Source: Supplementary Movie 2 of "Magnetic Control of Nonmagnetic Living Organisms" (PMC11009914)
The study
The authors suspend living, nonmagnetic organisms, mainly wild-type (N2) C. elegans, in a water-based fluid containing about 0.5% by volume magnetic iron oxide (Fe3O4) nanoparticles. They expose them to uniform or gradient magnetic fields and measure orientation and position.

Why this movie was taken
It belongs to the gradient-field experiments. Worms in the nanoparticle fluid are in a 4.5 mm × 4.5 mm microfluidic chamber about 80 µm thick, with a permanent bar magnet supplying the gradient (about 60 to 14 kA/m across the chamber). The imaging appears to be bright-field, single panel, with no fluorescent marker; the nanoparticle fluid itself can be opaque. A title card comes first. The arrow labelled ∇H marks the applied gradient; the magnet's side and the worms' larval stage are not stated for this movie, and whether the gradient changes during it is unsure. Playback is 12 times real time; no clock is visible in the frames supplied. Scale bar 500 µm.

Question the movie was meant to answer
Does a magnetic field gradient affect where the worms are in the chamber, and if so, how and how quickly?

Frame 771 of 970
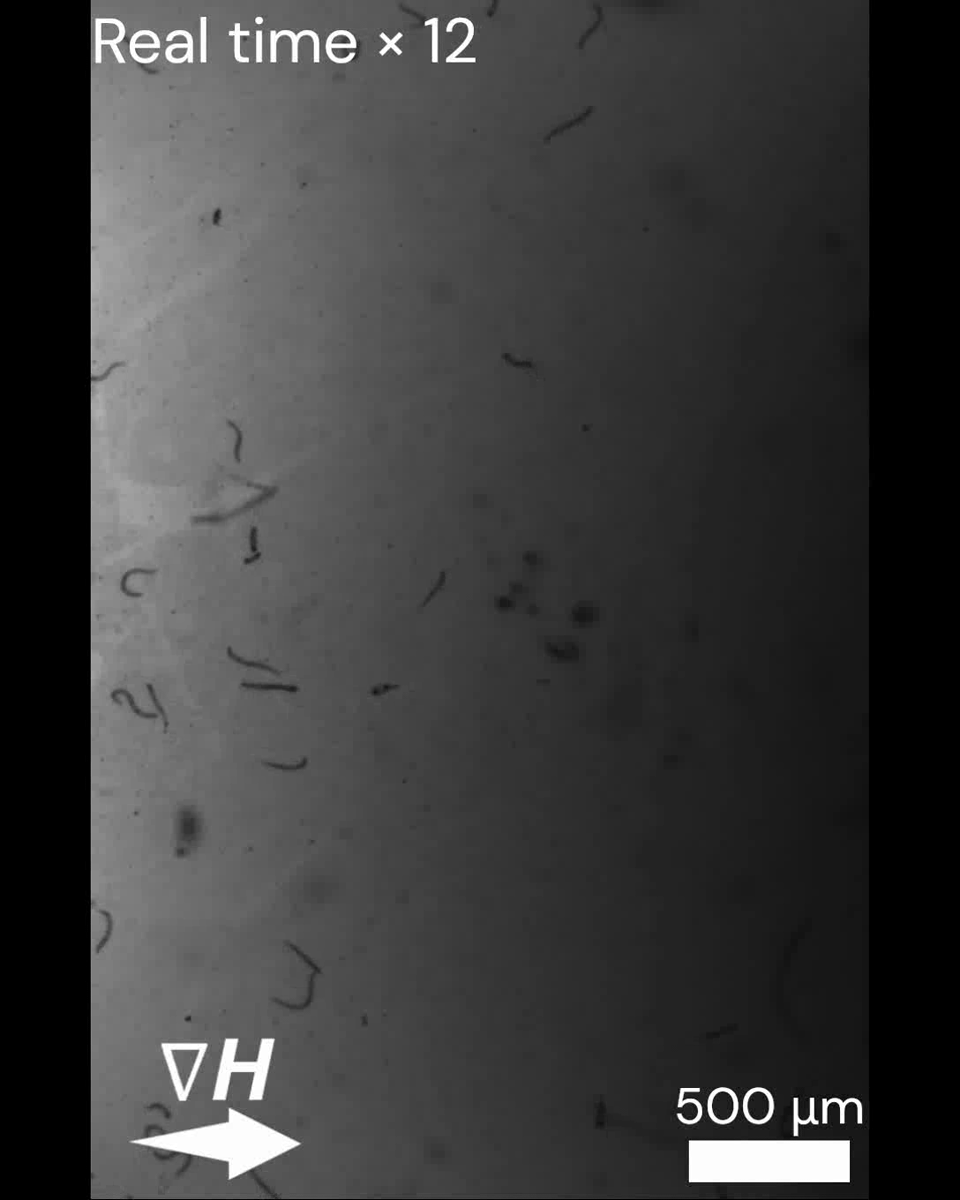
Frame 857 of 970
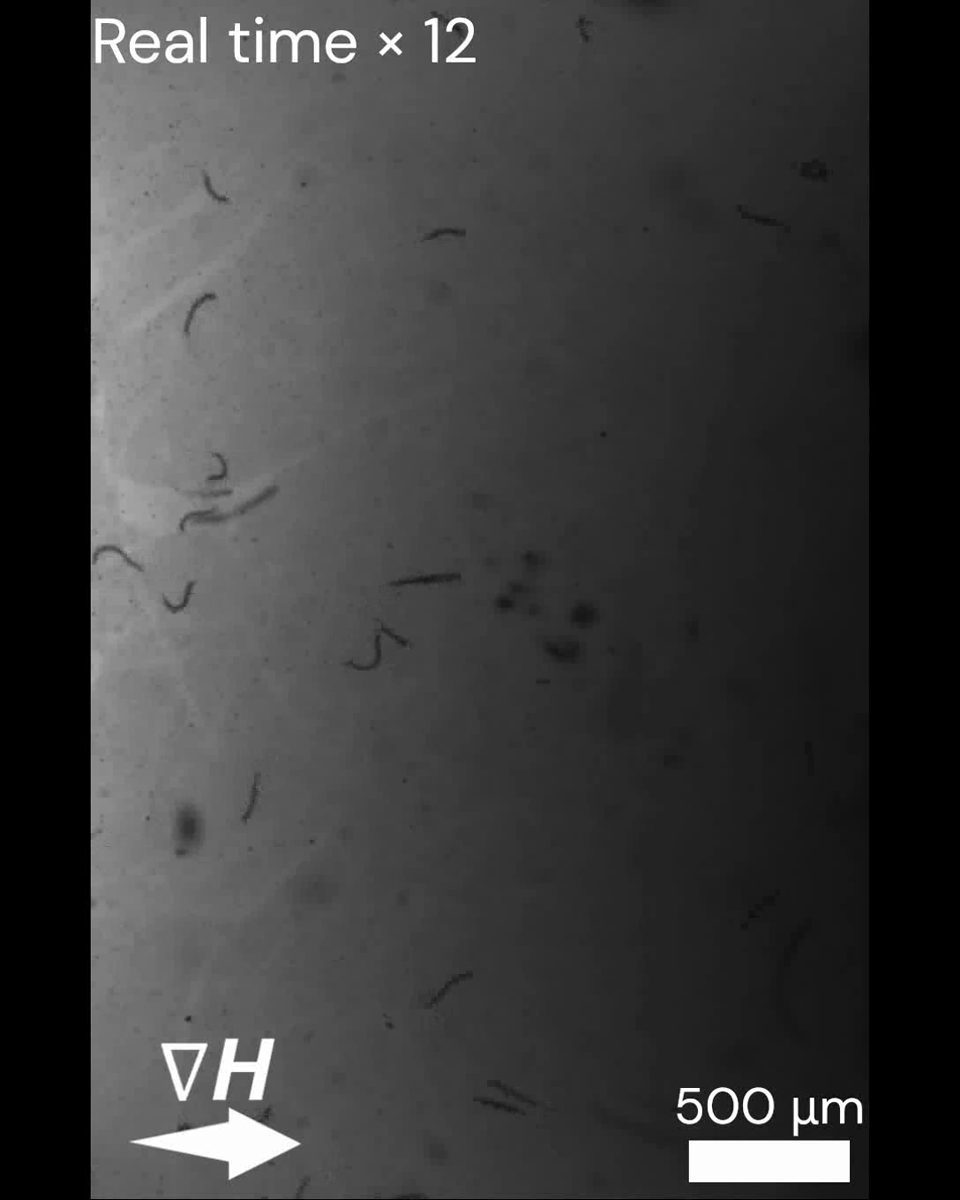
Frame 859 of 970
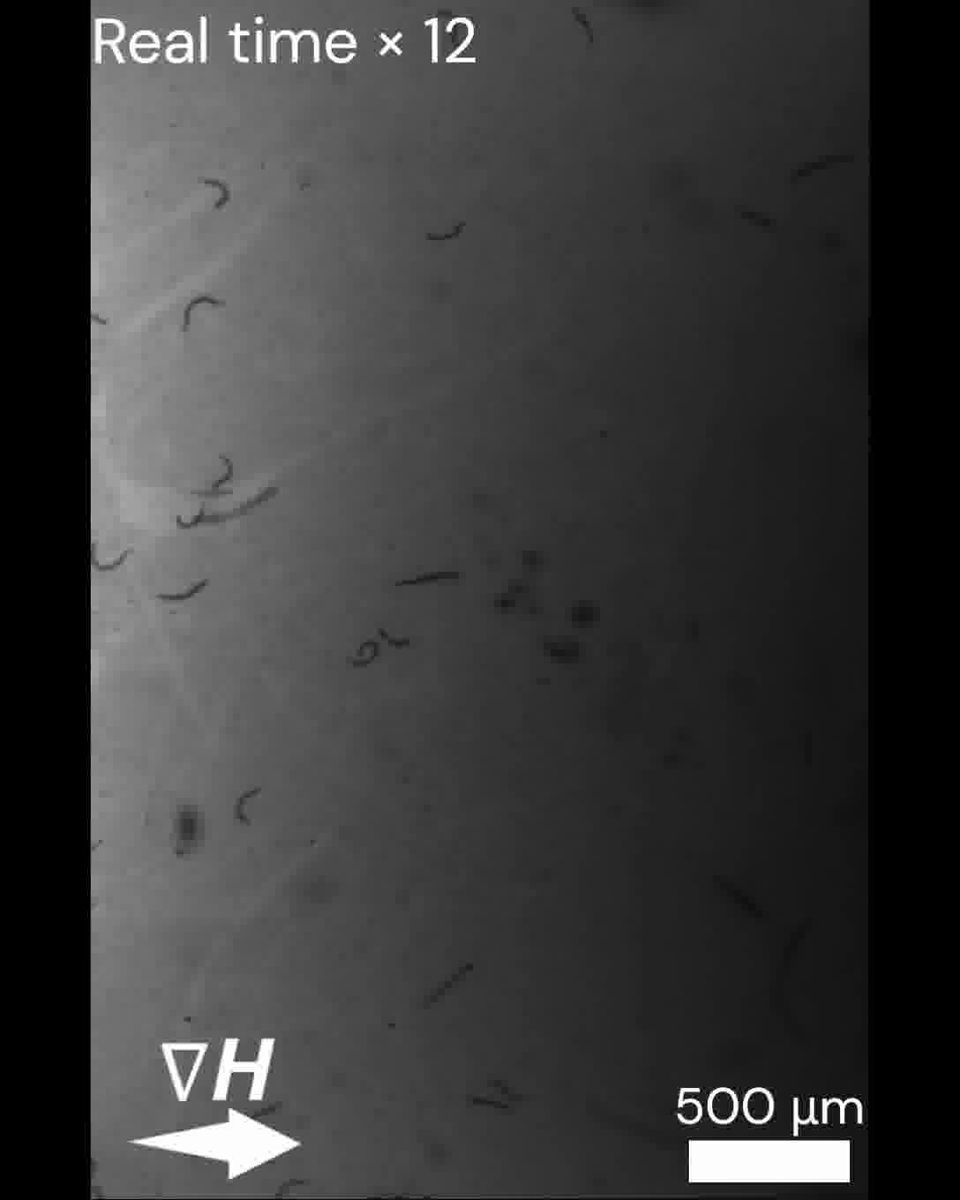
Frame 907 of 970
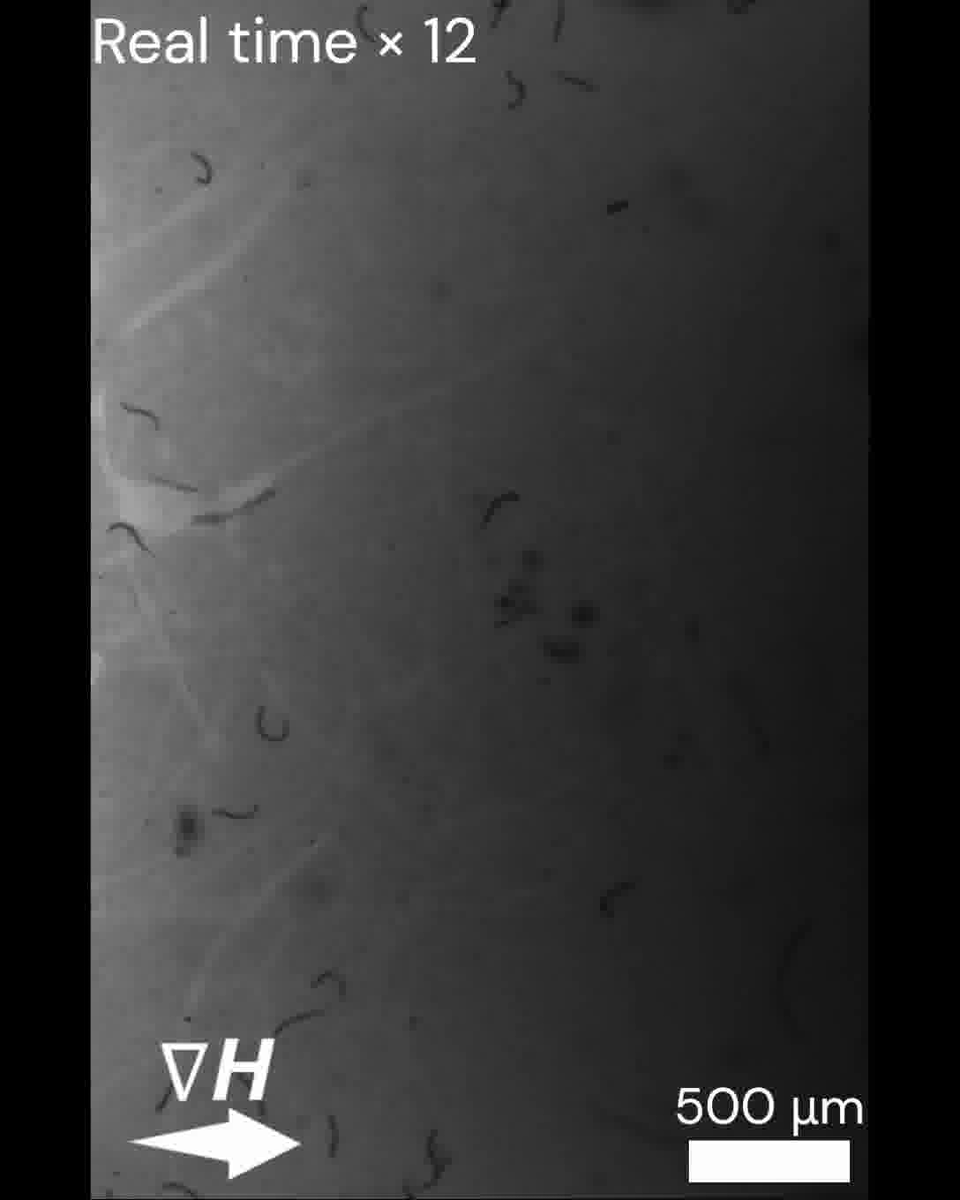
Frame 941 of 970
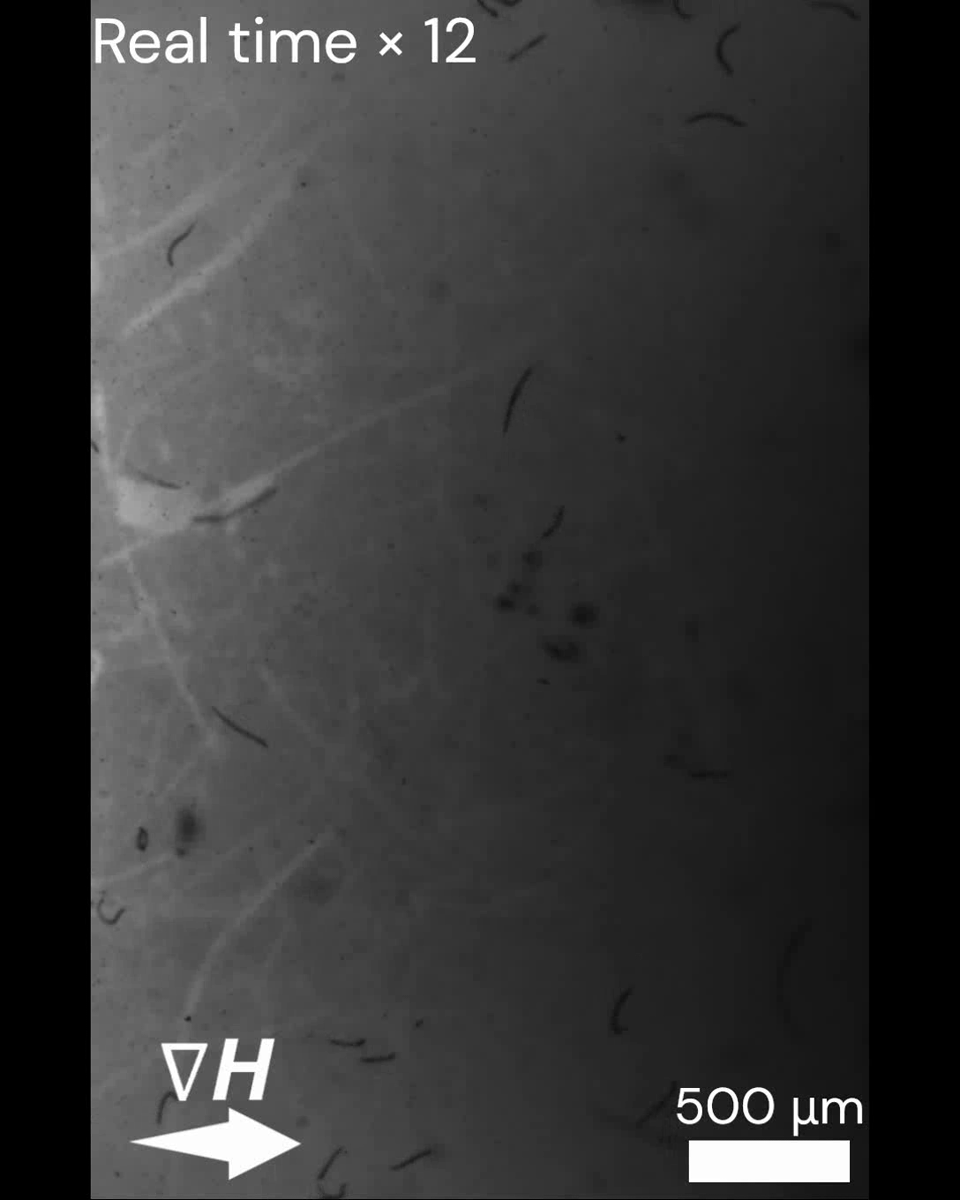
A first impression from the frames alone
A folded, barely moving worm drifts steadily, then holds its place after it opens and bends. Seen: a hairpin-shaped worm at 747 becomes a compact dark spot by 771–803 and a short dash at 830. It creeps against ∇H by roughly 0.2 mm over these 83 frames. By 857 a wavy worm lies just to the arrowhead side, and through 969 a bending worm there stays within about a body length with little net drift. Inference: if this is one animal, it offers a within-animal comparison in which the inactive body reports the late push (about 2–3 µm per frame) and swimming cancels it. Established: C. elegans can alternate swimming with inactive bouts in liquid, though tilt or a tight fold could also give this compact shape. The fluid also begins to darken during the second phase, so a weaker push is a competing cause.

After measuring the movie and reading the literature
One still worm drifts, then swims in place
One worm larva stayed curled up and almost still while drifting slowly away from the magnet, then uncurled and swam back and forth with little net movement, but a single animal doing this is no more than ordinary swimming on top of a weak push would give.

Worms in a magnetic nanoparticle fluid are pushed away from a magnet. The first reader saw a folded worm drift, then open and hold its place, and suggested that swimming cancels the push.

What is missing comes first. This is one animal. I found no still worm before the field, no second still worm under it, and no usable passive object beside this one after it opened. The cause of its drift and the effect of its swimming are therefore untested.

What is seen: one individual, linked in 117 of 117 decoded frames. Folded, it moves 0.21 mm in 83 frames and its shape hardly changes, 0.15-0.16 per step against 0.70 when swimming. Rest in a sharply bent posture is known for worms in liquid, so a rest bout is the likely reading, though inferred. A plain tilt is unlikely in an 80 µm chamber. A broader search over 75 late track fragments found no other still worm, and a candidate I had counted earlier failed because its shape keeps changing.

Several measurements go against the first account. The worm opens at 747-757 and partly at 783-789 yet still drifts the same way. The drift is not steady: it falls from -1.9 to about -1.1, then -0.5 and -0.1 px/frame before the worm opens for good at about 833. Afterwards it loops over 57 by 91 px, more than a body length in y.

Does swimming cancel the push? A single rigid particle, almost still before the field, moved at -1.8 px/frame after it was applied, so inert matter does drift away from the magnet. But other late swimmers moved -67 ± 109 px per 120 frames, and 27-35% of windows match or beat the target. One worm with no net drift is within ordinary swimming plus a continuing weak push.

A weakening push is a real rival. Slowing precedes opening, group drift falls several-fold during the movie, and one late speck elsewhere moved slightly toward the magnet, although that spot was slow earlier too. Late swimmers still average -0.45 px/frame, with large scatter. Field also flattens far from the magnet (Fig. S5). The left-side darkening starts after 851, after the opening, so it did not trigger it.

The paper shows population histograms and images, and says internal activity reduces control in adults and sperm, but compares no resting and swimming worm. The other three movies cannot test this. What remains is one clear example of known rest-swim alternation in a new setting. Many bouts with tracer beads under a constant gradient would be the test.

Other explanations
1. Swimming specifically cancels the push. For: 1 of 1 animal ends +32 px over 833-969. Against: 27-34% of other late-swimmer windows also have dx >= 0; it drifted at -0.65 and -1.24 px/frame when open or part open (747-757, 783-789); the drift had nearly stopped before it opened. As directed compensation about 0.05; as chance it is within the best explanation.
2. The push weakened with time or nanoparticle redistribution. For: folded drift halves before opening; the particle crossed the region at about -1.8 earlier; open-worm drift falls from -40 px per 20 frames (260-400) to about -8 (711-970); a late speck at (355, 1021) moved +0.32 px/frame at 729-747, although an object at about the same place earlier (-0.51) was also slow, so it may be dragging on a wall. Against: late swimmers after 857 still average -0.45 px/frame (71 blocks, 29 fragments, SD 2.3), a weak test. As a contributor about 0.5.
3. Worm dragging on a wall while folded: not excluded, about 0.15.
4. Tilt or end-on view: about 0.1. Summed darkness falls when compact (85 against 118), which a pure fold need not give; overlap or compression could.
5. Different animals: excluded by the gap-free track.
6. Splice or codec artefact: periodic codec refresh only, no jump in position.

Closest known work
Nearest opened: PMC7478975 (passages read). Same: C. elegans in liquid alternates swimming with inactive bouts in a sharply bent posture. Differs: adults, M9 buffer, no external push.
PMC11009914 (source, opened). Same: worms pushed down the gradient; control competes with internal activity. Differs: no within-animal comparison.
PMC2834598 (opened; abstract and start). Same: swimming alternates with quiescence in liquid. Differs: genetics, no push.
PMC8439010 (abstract in search only): motile and immobile worms under gravity; orientation, not drift.
What is left as new: one resting larva drifting in a ferrofluid gradient and then swimming. Four searches found no such comparison.

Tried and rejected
Second folded worm (695-731): withdrawn. It is short at times but keeps changing shape, 0.05-0.73 per step.
Still-bout search on raw crops: 25 hits, many probably fixed dirt or edge shading; replaced by the background-subtracted search, 7 hits over the whole movie: small rigid objects (tracks 8 twice, 27, 34, 294), one probable merge (333) and the target (295).
Late specks near the target as drift control: histogram peak at zero, fixed dirt and codec noise. The first rigid-object search found none; a check found one late speck moving +0.32 px/frame, which counts against a continuing uniform push.
Compact against open blocks, late: -0.56 ± 0.74 (6 blocks, 4 fragments) against -0.36 ± 2.02 px/frame (117 blocks, 55 fragments); no clear difference. Earlier compact blocks are mostly debris.
Summed darkness to separate fold from tilt: inconclusive. Beat counting: sampling too coarse.

